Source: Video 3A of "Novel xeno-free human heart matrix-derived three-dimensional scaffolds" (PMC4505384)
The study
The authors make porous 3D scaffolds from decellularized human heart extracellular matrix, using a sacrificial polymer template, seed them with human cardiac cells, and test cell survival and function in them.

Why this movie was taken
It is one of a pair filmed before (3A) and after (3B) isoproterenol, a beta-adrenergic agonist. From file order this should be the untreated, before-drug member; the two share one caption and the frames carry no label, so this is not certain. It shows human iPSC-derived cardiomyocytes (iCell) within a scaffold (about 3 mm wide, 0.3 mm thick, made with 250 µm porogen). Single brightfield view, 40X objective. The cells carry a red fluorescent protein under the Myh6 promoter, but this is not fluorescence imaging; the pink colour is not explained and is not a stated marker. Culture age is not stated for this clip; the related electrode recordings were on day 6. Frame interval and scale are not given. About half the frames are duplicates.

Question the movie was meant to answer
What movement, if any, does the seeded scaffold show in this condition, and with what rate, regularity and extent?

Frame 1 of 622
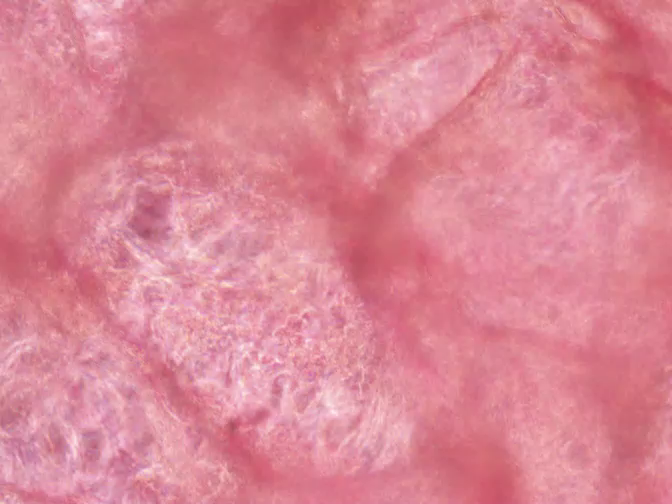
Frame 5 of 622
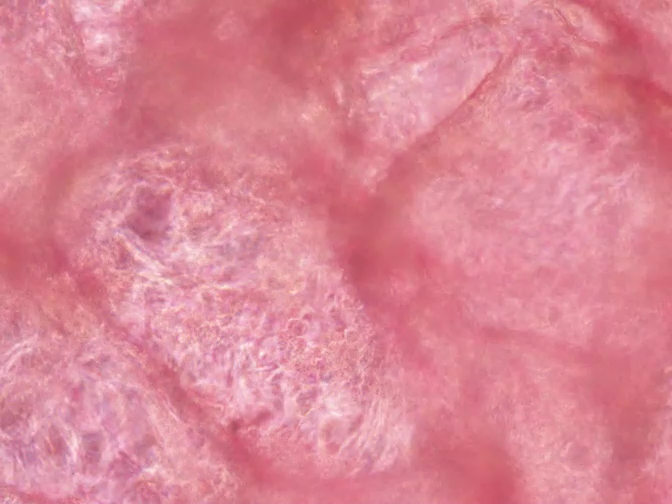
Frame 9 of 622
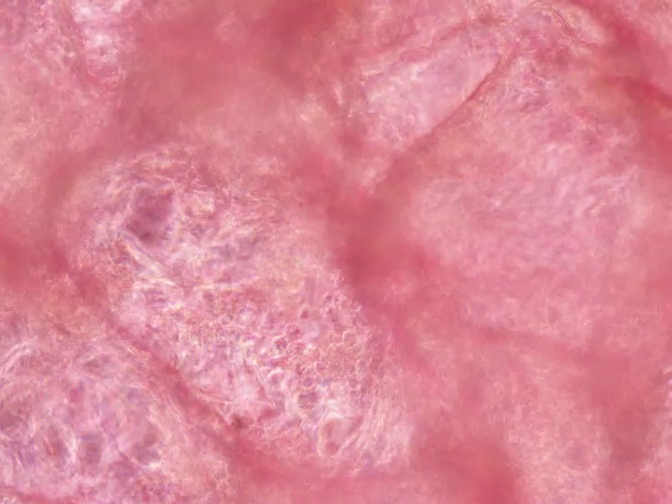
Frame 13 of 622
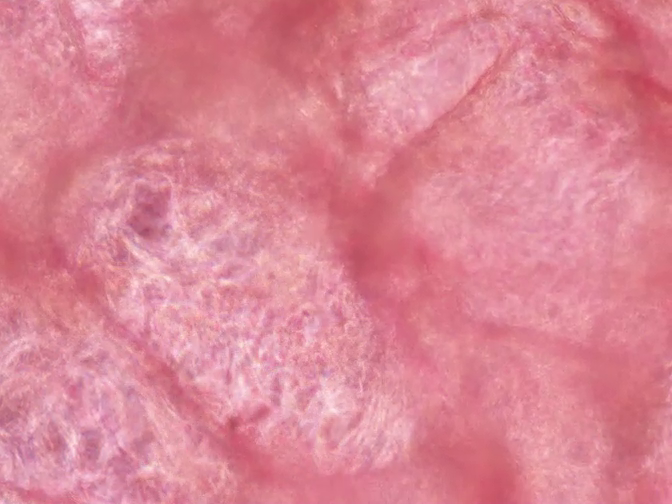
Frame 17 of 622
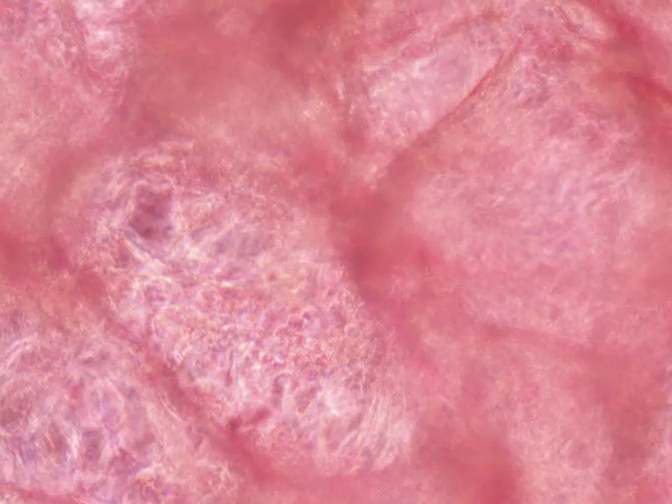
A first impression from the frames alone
The compartment's contents may shorten locally far more than the 3% wall narrowing. A rounded profile at the right of the contents seems to move toward the lower wall between frames 1, 5 and 9 and to be back by 13 and 17. Profiles in 284 (developing) and 337 (contracted) occupy similar positions along that path. By eye this travel is clearly larger than the spur's and runs roughly opposite to it, so the contents would converge on a point inside the compartment. Wall narrowing would then underestimate cell shortening, with soft matrix or slack attachment absorbing the rest. The caution is that profiles enter and leave focus, so one outline may be replaced by another.

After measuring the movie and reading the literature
Beating shortening concentrates inside one scaffold pore
In the one scaffold pore measured, material inside it drew together by about 8% in the image on all 38 beats, roughly twice the 4% average for the whole pore, while the neighbouring pore was stretched; whether this is true cell shortening or partly tilting is untested.

The tests that would settle the cause, volume imaging and separate labels for cells and matrix, cannot be run on this movie. What follows is projected motion in one pore.

The first reader suspected that material inside the central pore shortens more than its walls, but could not tell motion from cells passing through focus. Both occur. Some outlines do switch: one patch loses most of its resemblance to itself on contraction and one kymograph line changes abruptly, while neighbouring lines bend continuously. The reader was wrong that contents travel farther than the spur: 3.7 against 7.1 px.

Direction and convergence were right. Over 38 beats, 16.4 +/- 0.9 file frames apart, the right contents move towards the lower wall in 38 and the spur the other way in 38; with other reference regions the counts are 37 and 38. Two separate sets of beats give the same converging field, correlation 0.97-0.99.

Measured beat by beat, the contents shorten 7.8 +/- 1.1% across the pore and the whole compartment 3.8 +/- 0.5%; the ratio exceeds 1.5 in 38 of 38. The lower-left compartment lengthens 4.4 +/- 0.9%, also in 38 of 38. Two relaxed frames differ by -0.1 +/- 0.4%. Tiles that still match directly give 7.0%. A peak near 10% rests on few directly matching tiles. Upper contents shorten only 3-4%, so the excess is local; wall-to-wall narrowing is about 3% in one section and 5% in another.

Could changing focus fake this? From a true 3.7%, static foreign texture gave at most 4.1%. A fading layer with its own movement gave 1.0-4.9% over the same area. Substitution therefore biases the figure but did not reach 7-8%. Tilting or doming was not testable and may supply much of it.

The simplest reading is that one patch pulls harder, and compliant wall and neighbouring tissue take up part of the shortening. That is inference; slack attachment is untested.

Of two other movies measured, the post-drug one shows patchy strain up to 6.7% beside oppositely signed patches; the whole scaffold at low magnification is nearly even, up to 2.5%, which does not support strong concentration at that scale.

The source passages and Figures 3-5 report unison beating and electrical traces, not strain. Beating cultures with compressive centres near 10% are known (PMC6895104), as are averages hiding opposing strain (PMC10965069). Only the pore setting is new.

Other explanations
1. Tilt, doming or rotation out of plane: foreshortens a curved cell layer. Beat-locked loss of match and local contrast change (loop +13%, spur -6%) show some depth change. Could supply much of the 7-8%; no test available here. About 0.3.
2. Focus substitution alone: real for some outlines. Two synthetic tests produced at most 4.9% (radius 80 px) from a true 3.7%, and tiles that match directly give -7.0%. Other layer motions were not modelled. About 0.07 as the whole explanation; probably adds a bias.
3. Stage jitter or drift: uniform, so it does not create strain; relaxed-relaxed control -0.1 +/- 0.4%. Rejected.
4. Uniform shortening equal to the wall narrowing: rejected for this pore in 38/38 beats and by the transects.
5. Slack or slipping attachment: untested; nothing separates it from elastic stretch.

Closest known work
Nearest: PMC6895104 (passages opened): image correlation on spontaneously beating cardiomyocyte tissue, with a central compressive region as a possible contraction origin and strains up to about 10%. Same: convergence and size. Left as new: only the setting, a pore of a human-heart-matrix scaffold with its own wall and neighbour measured alongside.
PMC10965069 (passages opened): iPSC cardiac microbundles deform heterogeneously; averaging extension with compression attenuates strain. Same principle; differs in being post-held microbundles.
PMC13492994 (passages opened): strain fields and converging displacement nodes in fibre-matrix microtissues.
PMC10643565 (passages opened): 3D cardiomyocyte clusters need multi-plane imaging; supports the depth caution.
PMC7351515 (abstract only): lengthened parts inside contracting skeletal muscle, modelled.

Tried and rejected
Single-template tracking of the mid cells suggested 4-9 px travel, but its match fell to about 0.35, so that travel (and the mid-cell 36/38 count) is less trustworthy than the other patches. Early scripts failed or returned nothing (11 in part, 16) and were rewritten. A three-block strain analysis failed on empty phase bins; two blocks were used. Plain frame correlation in Video 3B was dominated by jitter and replaced by tile-motion components. Beats were timed by the loss of match of the mid-cell patch, so timing partly reflects depth change. No conversion to micrometres, seconds or force: no scale or frame interval. Drug comparison not attempted: different fields, unknown frame rate.

